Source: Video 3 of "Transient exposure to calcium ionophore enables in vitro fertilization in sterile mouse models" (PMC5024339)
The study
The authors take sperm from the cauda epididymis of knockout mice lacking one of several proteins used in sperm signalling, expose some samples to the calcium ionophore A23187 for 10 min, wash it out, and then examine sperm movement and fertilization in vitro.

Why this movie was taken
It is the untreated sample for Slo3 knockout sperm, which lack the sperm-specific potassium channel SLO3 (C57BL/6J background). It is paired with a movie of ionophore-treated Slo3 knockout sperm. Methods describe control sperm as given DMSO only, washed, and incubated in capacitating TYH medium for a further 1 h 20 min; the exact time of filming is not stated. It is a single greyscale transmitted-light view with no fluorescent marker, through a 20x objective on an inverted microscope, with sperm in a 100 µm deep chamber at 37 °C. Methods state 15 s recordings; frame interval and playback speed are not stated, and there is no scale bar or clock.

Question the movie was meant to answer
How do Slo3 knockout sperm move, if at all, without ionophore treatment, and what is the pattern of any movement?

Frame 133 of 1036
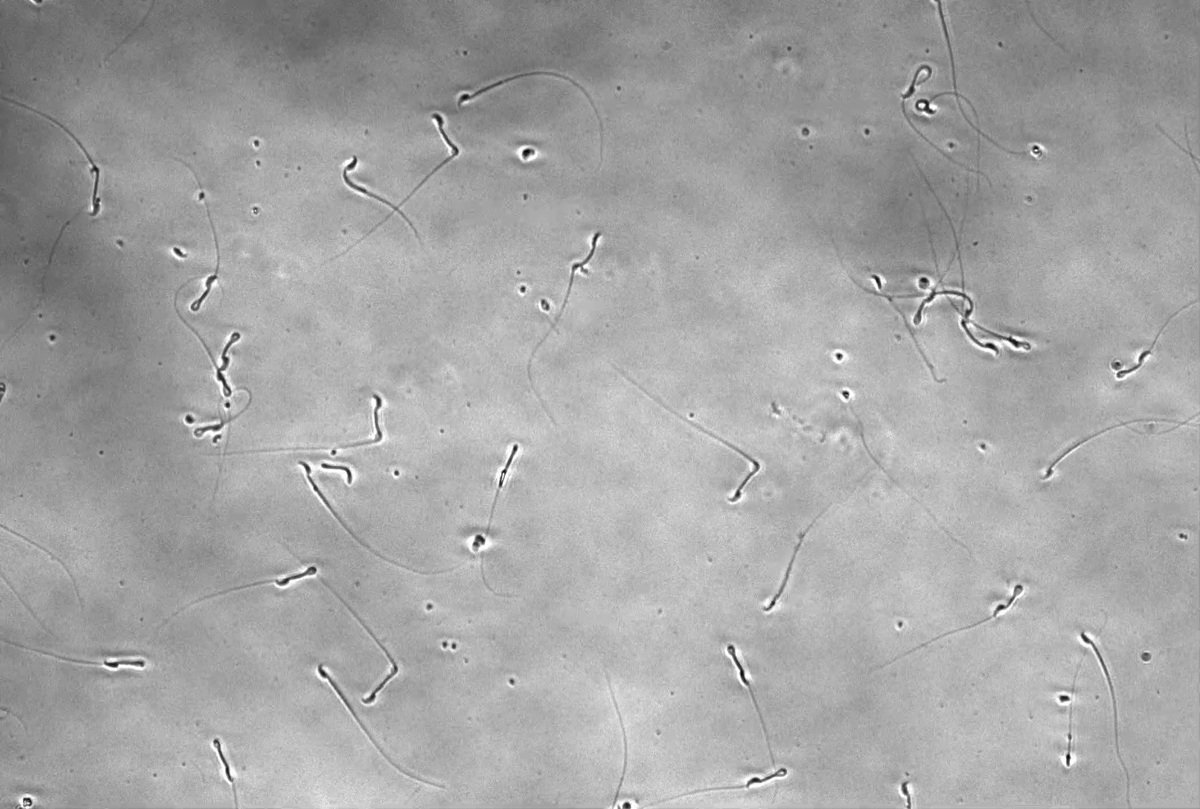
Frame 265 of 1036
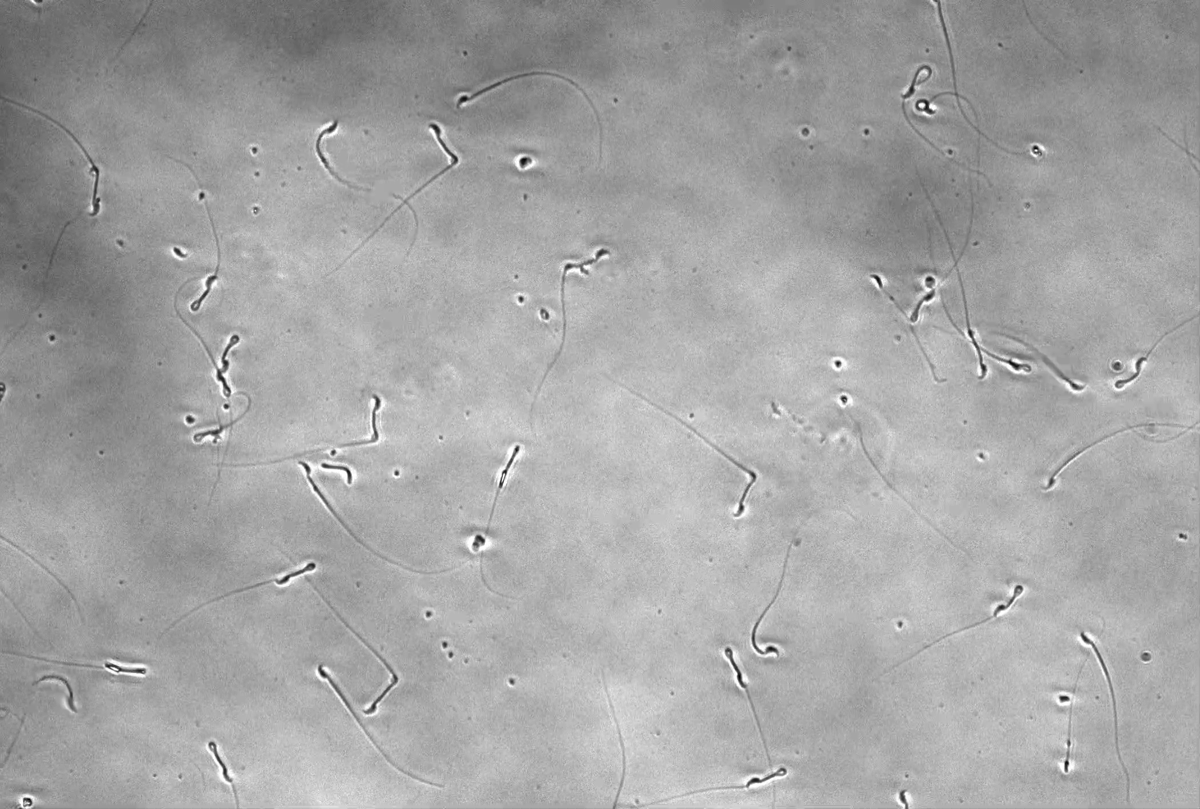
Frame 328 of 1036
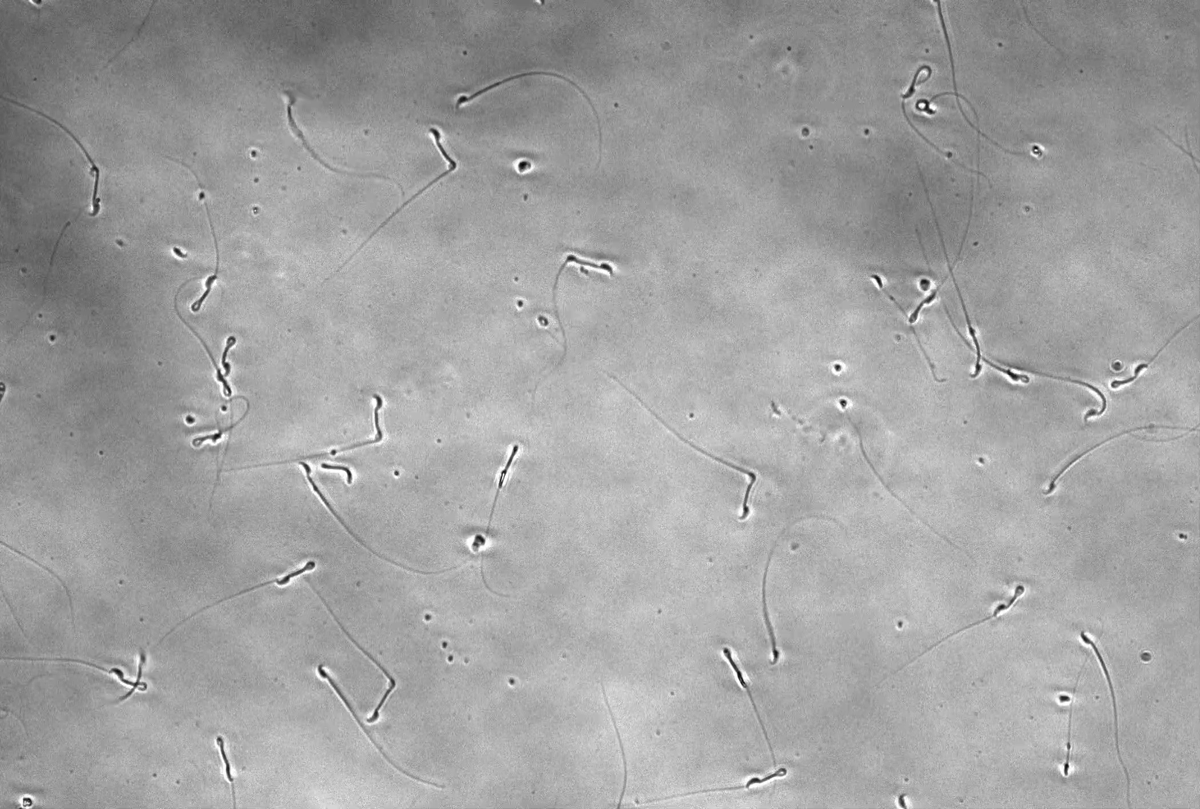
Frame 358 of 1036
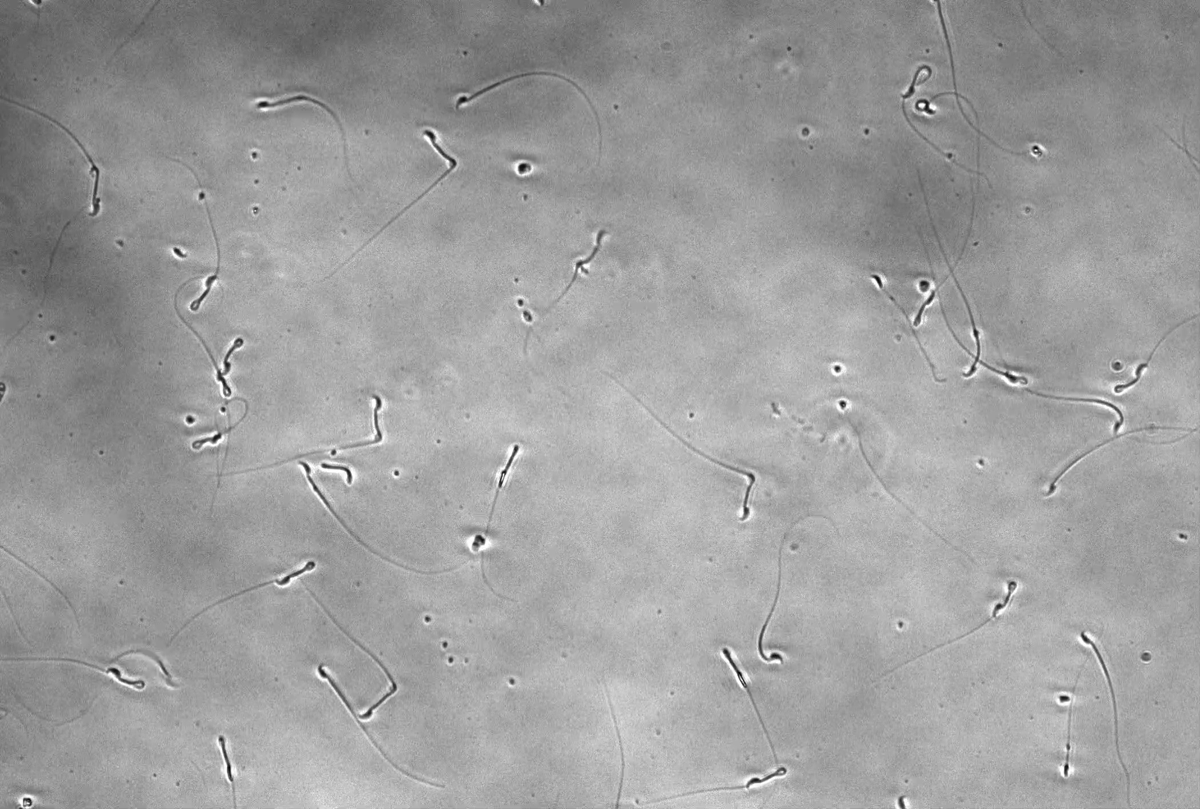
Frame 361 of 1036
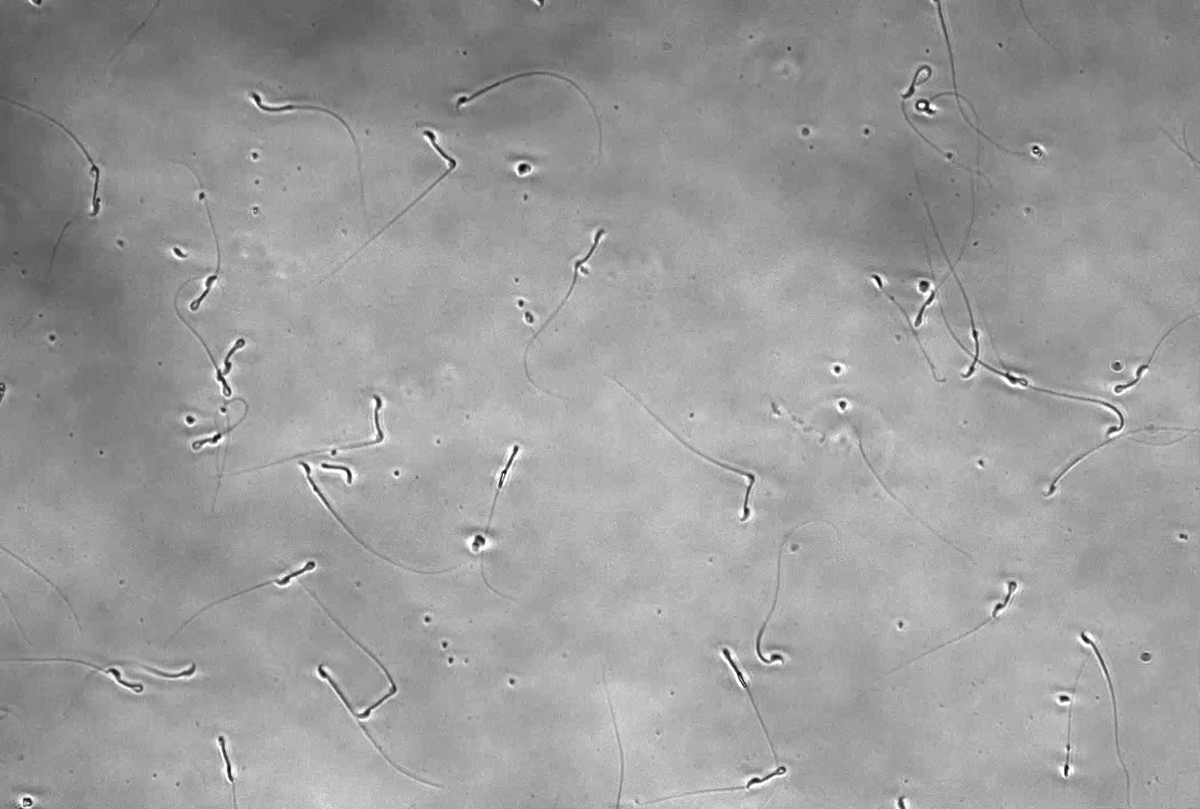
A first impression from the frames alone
One swimmer changes gear: it stalls while hooking one-sidedly beside a hairpin, then moves several times faster once a counter-bend appears. Seen: I compared head positions only in frames where the cell shows the same hooked shape. Its advance in close-up pixels is about 35 over frames 119-208, about 8 over 265-361, about 17 over 361-493, about 7 over 493-532, then about 28 over 532-571 and about 23 over 571-616. Hooks keep recurring throughout the stall, so the motor does not stop, but the gain per beat collapses and then recovers. The fast phase coincides with the first clear opposite bend behind the head (553-562) and with the head clearing the far end of the hairpin. Known: a stroke that bends mainly to one side gives little net thrust. Inferred: either a neighbour or surface held this cell back, or it switched from a one-sided to a propagating two-sided beat. The notes describe the asymmetry and the later travel separately. They do not report that the same cell changes between the two states.

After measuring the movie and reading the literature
Beating sperm stalls, then advances fivefold faster
Two of four measured mouse sperm lacking the SLO3 channel kept beating but almost stopped advancing while the far end of the tail was curled to the same side as the front hook, then advanced many times farther per beat once that curl was lost; whether the tail was caught or the beat itself changed is not settled.

The observation is confirmed; its cause is not. The test most needed by a snag, a tail point that stays fixed in the chamber, failed: the curl moves along with the cell at 11 pixels per 100 frames, against 15 for the head.

In this movie of untreated Slo3 knockout sperm, the swimmer in question keeps hooking every 36 to 60 frames. With positions taken in the same hooked shape and drift removed, it advances 17 and 23 pixels in the first two beats measured, averages 5 over five beats (one of them is 13), then makes 33, 27 and 38. A second swimmer advances 1 to 4 pixels per hook for three hooks, then 20 to 38. Two others, tracked only in part, show no stall. So the change of gear is seen in 2 of 4 measured swimmers.

Of the reader's two causes, the hairpin cell is unlikely: advance does not follow the gap to it, and the closest approach comes at the end of the stall. The counter-bend is real after the stall, about double, but the first cell made a fast beat before the stall with no more counter-bend than during it.

A feature the reader did not list goes with the stall in both cells. The far tail is bent to the same side as the hook while the cell is stalled, and this bend is lost or reversed when travel resumes. In the first cell the rank correlation with advance is -0.75 over eleven consecutive beats, which are not independent, and the tail is poorly visible in the last of them.

Two explanations remain close. A brief hold on the far tail (about 45%) fits a particle beside the curl that shifts as the tail comes away and the second cell's tail lying across a stuck tail. A spontaneous switch of waveform (about 35%) fits the curl travelling with the cell and the second cell's slower hooks once free. Contact, depth and the tail tip could not be tested. Seen: strides and bends. Inferred: either cause.

The paper reports only that these sperm move without hyperactivating, with bar charts and class averages. Beating in place followed by free swimming is already known in mouse sperm, held at the head (PMC4354980). What is left is the per-beat measurement and the distal curl, in two cells of one movie. Two other movies were opened but not measured per beat, and there is no wild-type movie, so nothing is claimed about SLO3.

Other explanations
1. Spontaneous switch between a one-sided, same-side-bent waveform and a two-sided one, about 35%. For: the curl travels with the cell; counter-bend is about doubled in cell 1 after the stall and higher in most moving beats of cell 2; cell 2's hook interval goes from 30-42 to 60-70 frames. Against: cell 1 already made a 23 px beat with no more counter-bend than in the stall; the third stalled beat of cell 2 has a counter-bend as large as the moving ones; cell 1's hook interval shows no such change. 
2. Surface or depth effect on thrust, about 15%. For: no depth information. Against: weak only; peak head darkness in cell 1 is steady (124-147) at hook frames 125-473, so no large focus change is seen. 
3. Held by the hairpin cell, about 5%. Against: no relation to gap, and cell 2 stalls without one at its head. 
4. Drift or beat-phase sampling: under 1%; same-pose positions used and drift removed.

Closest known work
PMC4354980 (Babcock 2014), opened in part: mouse sperm loosely attach to surfaces or other cells while still beating, then spontaneously detach and swim, or the reverse. Same: one cell changes between beating in place and travelling. Differs: their attachment is at the head, usually with spinning, and beat frequency changes little; here the head is not seen held, a same-side distal tail curl marks the stall, and sperm are Slo3 KO. Left as new: per-beat stride and its association with the distal curl, in 2 cells. 
Seen only as search abstracts, not opened: PMC5134015 (model of sperm near adhesive substrates), PMC8159377 (tethered mouse sperm energetics), PMC4448824 (scattering at a channel step).

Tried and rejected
Hairpin gap as cause: rho 0.05. Counter-bend as a general predictor of stride in cell 1: rho 0.34, not supported. Beat interval: rho 0.00. Whole-field jump: excluded. Pinned node along the tail: inconclusive. Curl fixed in the chamber: came out against; my earlier wording that the curl stays in place is withdrawn. Tail-tip tracking: not possible, traces end at varying lengths. Phase correlation of stuck cells: unreliable where swimmers enter the box. Per-beat tracking in the other movies: not done. Several low-score template hits for cells 3 and 4 land on other objects and were ignored.

